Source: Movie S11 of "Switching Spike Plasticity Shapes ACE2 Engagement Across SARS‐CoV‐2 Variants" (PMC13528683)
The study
The authors film purified, prefusion-stabilised spike ectodomain trimers from the ancestral virus and nine variants with high-speed atomic force microscopy (AFM), and separately measure their binding to the ACE2 receptor.

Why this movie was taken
It is one of twelve raw recordings, apparently one per spike preparation. The caption names no variant; by the paper's order the eleventh would be Omicron XBB1.5, but this is not certain. There are no cells and no fluorescence: the orange scale is presumably height, brighter being higher. The spike lies on mica in buffer at room temperature. Analysed spikes have the stalk up and the three receptor-binding domains (RBDs) touching the mica. Frames are 159.6 ms apart (137 frames, about 22 s if none were dropped), 80 × 80 nm, 0.8 nm per pixel. The scale bar is unlabelled. Coloured dots and lines are manual tracking marks; the authors tracked the three RBD tips and the spike centre, but no key says which colour is which.

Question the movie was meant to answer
How do the RBDs of a single spike move relative to its centre over time, and how far out do they reach?

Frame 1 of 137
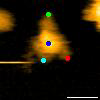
The coronavirus spike is a trimer: each protomer carries an S1 part, including one receptor-binding domain (RBD), around a central S2 fusion core. On virions, each RBD swings on a flexible hinge between "down", packed against its neighbours, and "up", where its ACE2-binding surface is exposed; ACE2 engagement then helps free S2 for fusion. This ectodomain is locked prefusion and no cell is present, so the experiment probes the RBDs' own motion, driven by thermal energy and modified by contact with mica and tip.

The spike appears to lie stalk-up, as a tall central mass with lower projections spreading from it. The tall part fits the trimer body under its stalk, and the projections fit RBDs reaching onto the mica. Taking the mark on this mass as the centre and the other three as RBD tips, one RBD reaches about 23 nm and the others about 19 and 14 nm, edges the AFM tip broadens. The two shorter arms sit only about 70° apart, so the trimer is far from threefold symmetric, probably because each RBD takes its own position and surface grip. Their faint, ragged edges may reflect movement during scanning, but one frame cannot show that. Neighbouring particles, probably other spikes, are separate from this one.

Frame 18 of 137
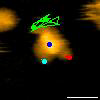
One RBD is now clearly far more mobile than its two partners. Over about 2.7 s its tip reverses again and again, turning on average about 25° from one frame to the next, and its track covers roughly 80° around the trimer centre. The largest move, at about 1.8 s, takes it some 24 nm across the arc within one 0.16 s frame, while its reach varies between about 18 and 23 nm. The other two tips wander only a few nanometres and the centre barely moves, so the arm is moving within the trimer, not the whole spike turning or drifting.

This fits thermal motion about the flexible S1 hinges. Other spikes filmed this way also sweep their RBDs in arcs, by 19-24° per frame and without noticeable tip dragging (PMC9789309). A free domain should diffuse faster still, so brief contacts with the mica probably slow this RBD while its partners stay stuck. Such jumps can outrun the camera, so single grips cannot be timed here. The reach exceeds what an RBD about 5 nm long would give alone, so neighbouring S1 probably extends with it, plus some tip broadening. On a virion, such a range could help an RBD find ACE2.

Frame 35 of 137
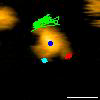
The mobile RBD keeps sweeping, but it explores no new territory. Over another 2.7 s its tip visits the far end of its arc twice in the first 0.7 s, then moves back and forth across the other two-thirds or so, still turning more than 20° per frame on average and filling in earlier paths without widening them. Its reach stays between about 16 and 23 nm. This looks like confined thermal motion: the flexible S1 connection lets the RBD swing but limits how far it can go. Its preference for one part of the arc probably reflects better grip on the mica there, or a favoured hinge angle, which this movie cannot separate.

The partners stay within a few nanometres, and the centre shifts by only about 2 nm, so the three RBDs have not exchanged roles. Persistent mica attachment remains the likeliest reason. The brief streaks beside the trimer last only a few scan lines, probably loose material or tip instability rather than an RBD extending, and the spike keeps its overall form.

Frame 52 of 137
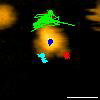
The mobile RBD now breaks out of its usual arc. About half a second into this interval its tip swings roughly 25° past the earlier limit, widening the range to about 110°. There it appears as a rounded lobe joined to the trimer body by a narrower bridge, as expected for a compact domain on a flexible S1 connection. The visit lasts a single frame: the tip travels nearly 20 nm out and, in the next 0.16 s, nearly 20 nm back, and later crosses to the opposite side at a reach of about 24 nm. This was a rare, brief visit, probably a release from the mica without a lasting new grip; a passing loose particle mistaken for the RBD is also possible. The earlier arc was therefore a preference rather than the hinge's limit, as I had suggested.

The tip also pushes slightly further out, to about 25 nm. One partner shifts about 5 nm sideways and partly returns, then does so again, suggesting its surface contact can slip too. The third stays put, and the trimer remains intact.

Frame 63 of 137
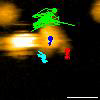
A large, loosely held particle arrives beside the spike in the last half-second, yet the trimer keeps its form. The particle first appears in only a few scan lines, then as a broader mass, as expected for something shifting while the tip scans it. It stands taller than the trimer body and spans roughly a spike's width, so it is probably another spike or an aggregate from solution, or dragged in by the tip, rather than an extending RBD. Their edges meet, but tip broadening can do that without binding.

The mobile RBD keeps swinging: its tip crosses about 17 nm of its usual arc in 0.3 s at a reach near 23 nm. The crossing is no faster than some earlier ones, so the newcomer need not have caused it, though a collision remains possible. The centre and one partner shift about 2-3 nm the same way, and a neighbouring particle moves similarly, so this is probably drift. The other partner makes a sideways trip of about 4 nm from 8.9 to 9.4 s, before the large mass appears, and ends where it began despite the drift, so its surface contact is probably slipping.

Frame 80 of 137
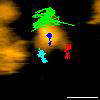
The spike stays intact beside the disturbance, and its mobile RBD keeps swinging within its familiar range. For much of these 2.7 s the tip lies near mid-arc, visits one side late on, then returns about 12 nm within half a second. Its reach remains about 19-22 nm. The track creeps outward mainly because the whole spike shifts about 2 nm that way, so this is not evidence of further extension. The partners still make only short movements, one of about 5 nm near the end, consistent with persistent but slipping surface contacts.

The large particle loses its tall part within about a second and becomes lower, streaky material that keeps rearranging. Its edge draws back from the trimer and returns several times: a dark gap opens at times, but streaks still bridge it in other frames up to the end of this interval. Contact that comes and goes this way argues against lasting binding, and tip broadening could make near neighbours seem to touch. It was probably a loose aggregate or several spikes, spread out by adsorption or disturbed by the tip. Its effect on the RBD's swinging cannot yet be excluded.

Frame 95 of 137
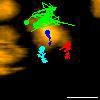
The mobile RBD briefly reaches farther from the trimer centre, then swings widely across its arc. Over these 2.4 s its tip stands about 25-26 nm out at two moments, returning to about 21 nm after each. The centre drifts too little to explain this, so the RBD-bearing part of S1 probably stretches outward reversibly, by thermal motion or a pull from the scanning tip. At the longer reach the tip lies within about 2 nm of the edge of the scan, so still longer reaches could be cut off. At the end the RBD crosses about 25 nm in 0.3 s, through nearly 80°, comparable to the largest earlier jump. It now lies slightly past its usual limit on that side, as a lobe still joined to the body, at a reach of about 20 nm. A lost mica contact would give such a jump.

The trimer centre and both partners shift about 2-3 nm together for part of this time, and neighbouring particles move similarly, so this is mostly drift. One partner also makes a brief inward excursion of more than 5 nm and returns, suggesting another slip. The loose material keeps rearranging, but a clear gap separates it from the spike from about 12.9 s, so direct contact with it is an unlikely cause of the swing.

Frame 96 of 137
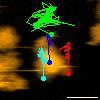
The trimer does not travel across the mica here, although its centre and both partner RBDs move about 22-24 nm in a single frame (0.16 s). Its neighbours shift about as far in the same direction, so this is almost certainly a jump or repositioning of the scanned area, which brings the spike back from the edge toward which it had drifted. Relative to the centre, the partners hold their places to within about 2 nm, so their surface contacts apparently persist.

Measured that way, the mobile RBD does move. Its mark swings roughly 65° back toward mid-arc, about 23 nm in one frame, and its reach lengthens from about 20 to 22 nm. The far position was therefore a visit of one frame, not a stable new grip. A weak mica contact letting go would explain the return. Only faint streaks lie at the marked tip, however, beyond a clearer lobe on the body that lies about 30° short of it, so the RBD may have moved during the scan, or the mark may overstate the swing.

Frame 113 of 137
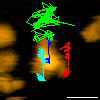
The mobile RBD keeps swinging, now within a narrower part of its range. Over these 2.7 s its tip crosses about 15 nm to one side within half a second, later returns, and reaches the opposite edge. Its new path covers only about 50° around the centre, against about 110° before, and matches its most visited sector. This fits weak mica contacts that keep catching and releasing the RBD, while the longer excursions stay rare. The return to mid-arc also makes the swing I doubted earlier more believable.

Its reach ranges more than its direction suggests: the lobe stretches to about 26 nm at 16.3 s, then stands near 18 nm in the next frame. S1 probably extends and folds back, though the RBD may also have moved during a scan. A faint patch then appears some 26 nm out on the other side while the marked lobe stays where it is; that is probably loose material passing, or the RBD caught twice in one scan.

One partner slips about 5 nm sideways several times and mostly returns, while the other wanders only a few nanometres. Both still keep their own sides of an intact trimer.

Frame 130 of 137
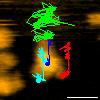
The contrast between the three RBDs narrows: the mobile one stays mostly in one part of its range, while both partners make clear slips. Over these 2.7 s the mobile tip's new track falls mainly in a patch about 8 nm wide on one side, roughly 20-25° around the centre, at a reach near 18-22 nm. It leaves once, crossing about 10 nm to the other side in the first second and returning in the next frame, and it does not widen its arc. Frequent return to a favoured mica contact would explain this, though so would chance in a random search.

About halfway through, one partner swings about 8 nm sideways between two frames at a reach near 17 nm, its lobe standing out from the body, and returns within half a second. The other shifts 3-4 nm toward it, goes back, and has shifted again now. The partners are therefore less firmly stuck than my early notes implied; all three RBDs probably grip and release, at different rates.

The centre's 2-3 nm shift is probably drift. Loose material nearby keeps rearranging, and a faint patch almost 40 nm from the centre is too far away to be an RBD.

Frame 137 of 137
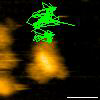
The spike ends the recording as an intact trimer, its three RBDs still moving at different rates. Over these 1.1 s the mobile RBD swings about 10 nm sideways and back within its familiar arc, so its recent stay in one patch was a pause at most. It comes closer in, to about 17 nm for one frame, probably as S1 flexes inward. One partner slips about 5 nm along the mica and returns, wholly or in part; the other barely moves.

With most tracking marks gone, the body shows two lower lobes on the partners' side and a narrower arm toward the mobile RBD. The tall part is a ridge about 13 nm long and 5 nm wide. A similarly aligned high region can be made out around the centre mark in many early frames, so this is not a new shape, but how the trimer rests on the mica. A stalk leaning over the body is one possible reading.

Overall, this single spike suggests flexible S1 hinges let an RBD sweep widely, with uneven mica contacts setting how often each moves. ACE2 binding, and whether this is typical of the variant, remain untested here.

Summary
The spike trimer's RBDs hang from flexible S1 hinges around the S2 core, so thermal energy can swing them. Here they probably also catch on and release the mica, which slows and divides their motion. From 0 to 2.7 s one RBD swings back and forth over an arc of roughly 80°, about 25° per frame on average and once 24 nm in a single frame (near 1.8 s), while its partners mostly wander a few nanometres. It retraces that arc until about 5.9 s, when an excursion lasting one frame widens its range to about 110°.

Loose material arrives near 9.6-9.9 s and rearranges, touching the trimer's edge on and off until about 12.8 s, but the spike keeps its form and the swinging continues after a lasting gap opens. Another wide swing, about 25 nm in 0.3 s, comes just before 15.0 s. The whole field then jumps at 15.2 s, an imaging shift rather than spike travel. Afterwards the RBD keeps to a narrower sector, staying mostly on one side between 17.9 and 20.6 s, while both partners slip, one by about 8 nm. The trimer is intact at 21.7 s.

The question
This movie answers partly. The three RBDs move unequally: one swings across about 110° around the centre, usually 18-24 nm out, with extremes near 16 and 26 nm. Its partners hold their sectors, starting about 14 and 19 nm out, with occasional slips of 5-8 nm. Frames 1 to 52 show the unequal mobility, the largest single-frame jump and the rare excursion; frames 85, 90 and 103 the longest reaches; and frames 113 to 137 the later confinement and partner slips. Drift and the frame 96 jump make measurements relative to the centre essential. Tip broadening inflates reach, manual marks add uncertainty (hidden at times under their own trail), and the mobile tip's direction in one frame barely predicts the next, so 160 ms sampling misses faster motion. One spike cannot represent its variant.

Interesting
1. Two RBDs stay nearly fixed while the third sweeps, and the roles never swap. In an earlier study of ancestral spikes, individual RBDs covered about 140-160° (PMC9789309), and in two other recordings of this paper all three swing. The near-still partners are thus the unusual feature, which favours a chance surface attachment over a general asymmetry, but different variants may also differ. Two anchored domains may hold the trimer down while one searches. Many spikes of one variant on different surfaces, at varied scan forces and directions, would separate these.

2. The mobile RBD reaches much farther than its own length, sometimes as a lobe on a narrower bridge (frame 38), and slightly beyond the 10-20 nm found before (PMC9789309). Neighbouring S1 probably opens with it, which could widen the search for ACE2. I am moderately confident; tip broadening contributes. Spikes can also lie sideways with the stalk on the mica (PMC9789309), so this long arm being a stalk is a less likely alternative. Crosslinking the RBD hinge or S1, labelling the stalk, and comparing with simulated AFM images would test it.

3. The final frame shows a tall ridge, and a similarly aligned high region is visible around the centre mark early on. This may be a leaning stalk or simply the trimer's tilt, rather than a late change. My confidence is low, because tracking marks cover part of it. Unmarked recordings, and spikes with a shortened or labelled stalk, would help.

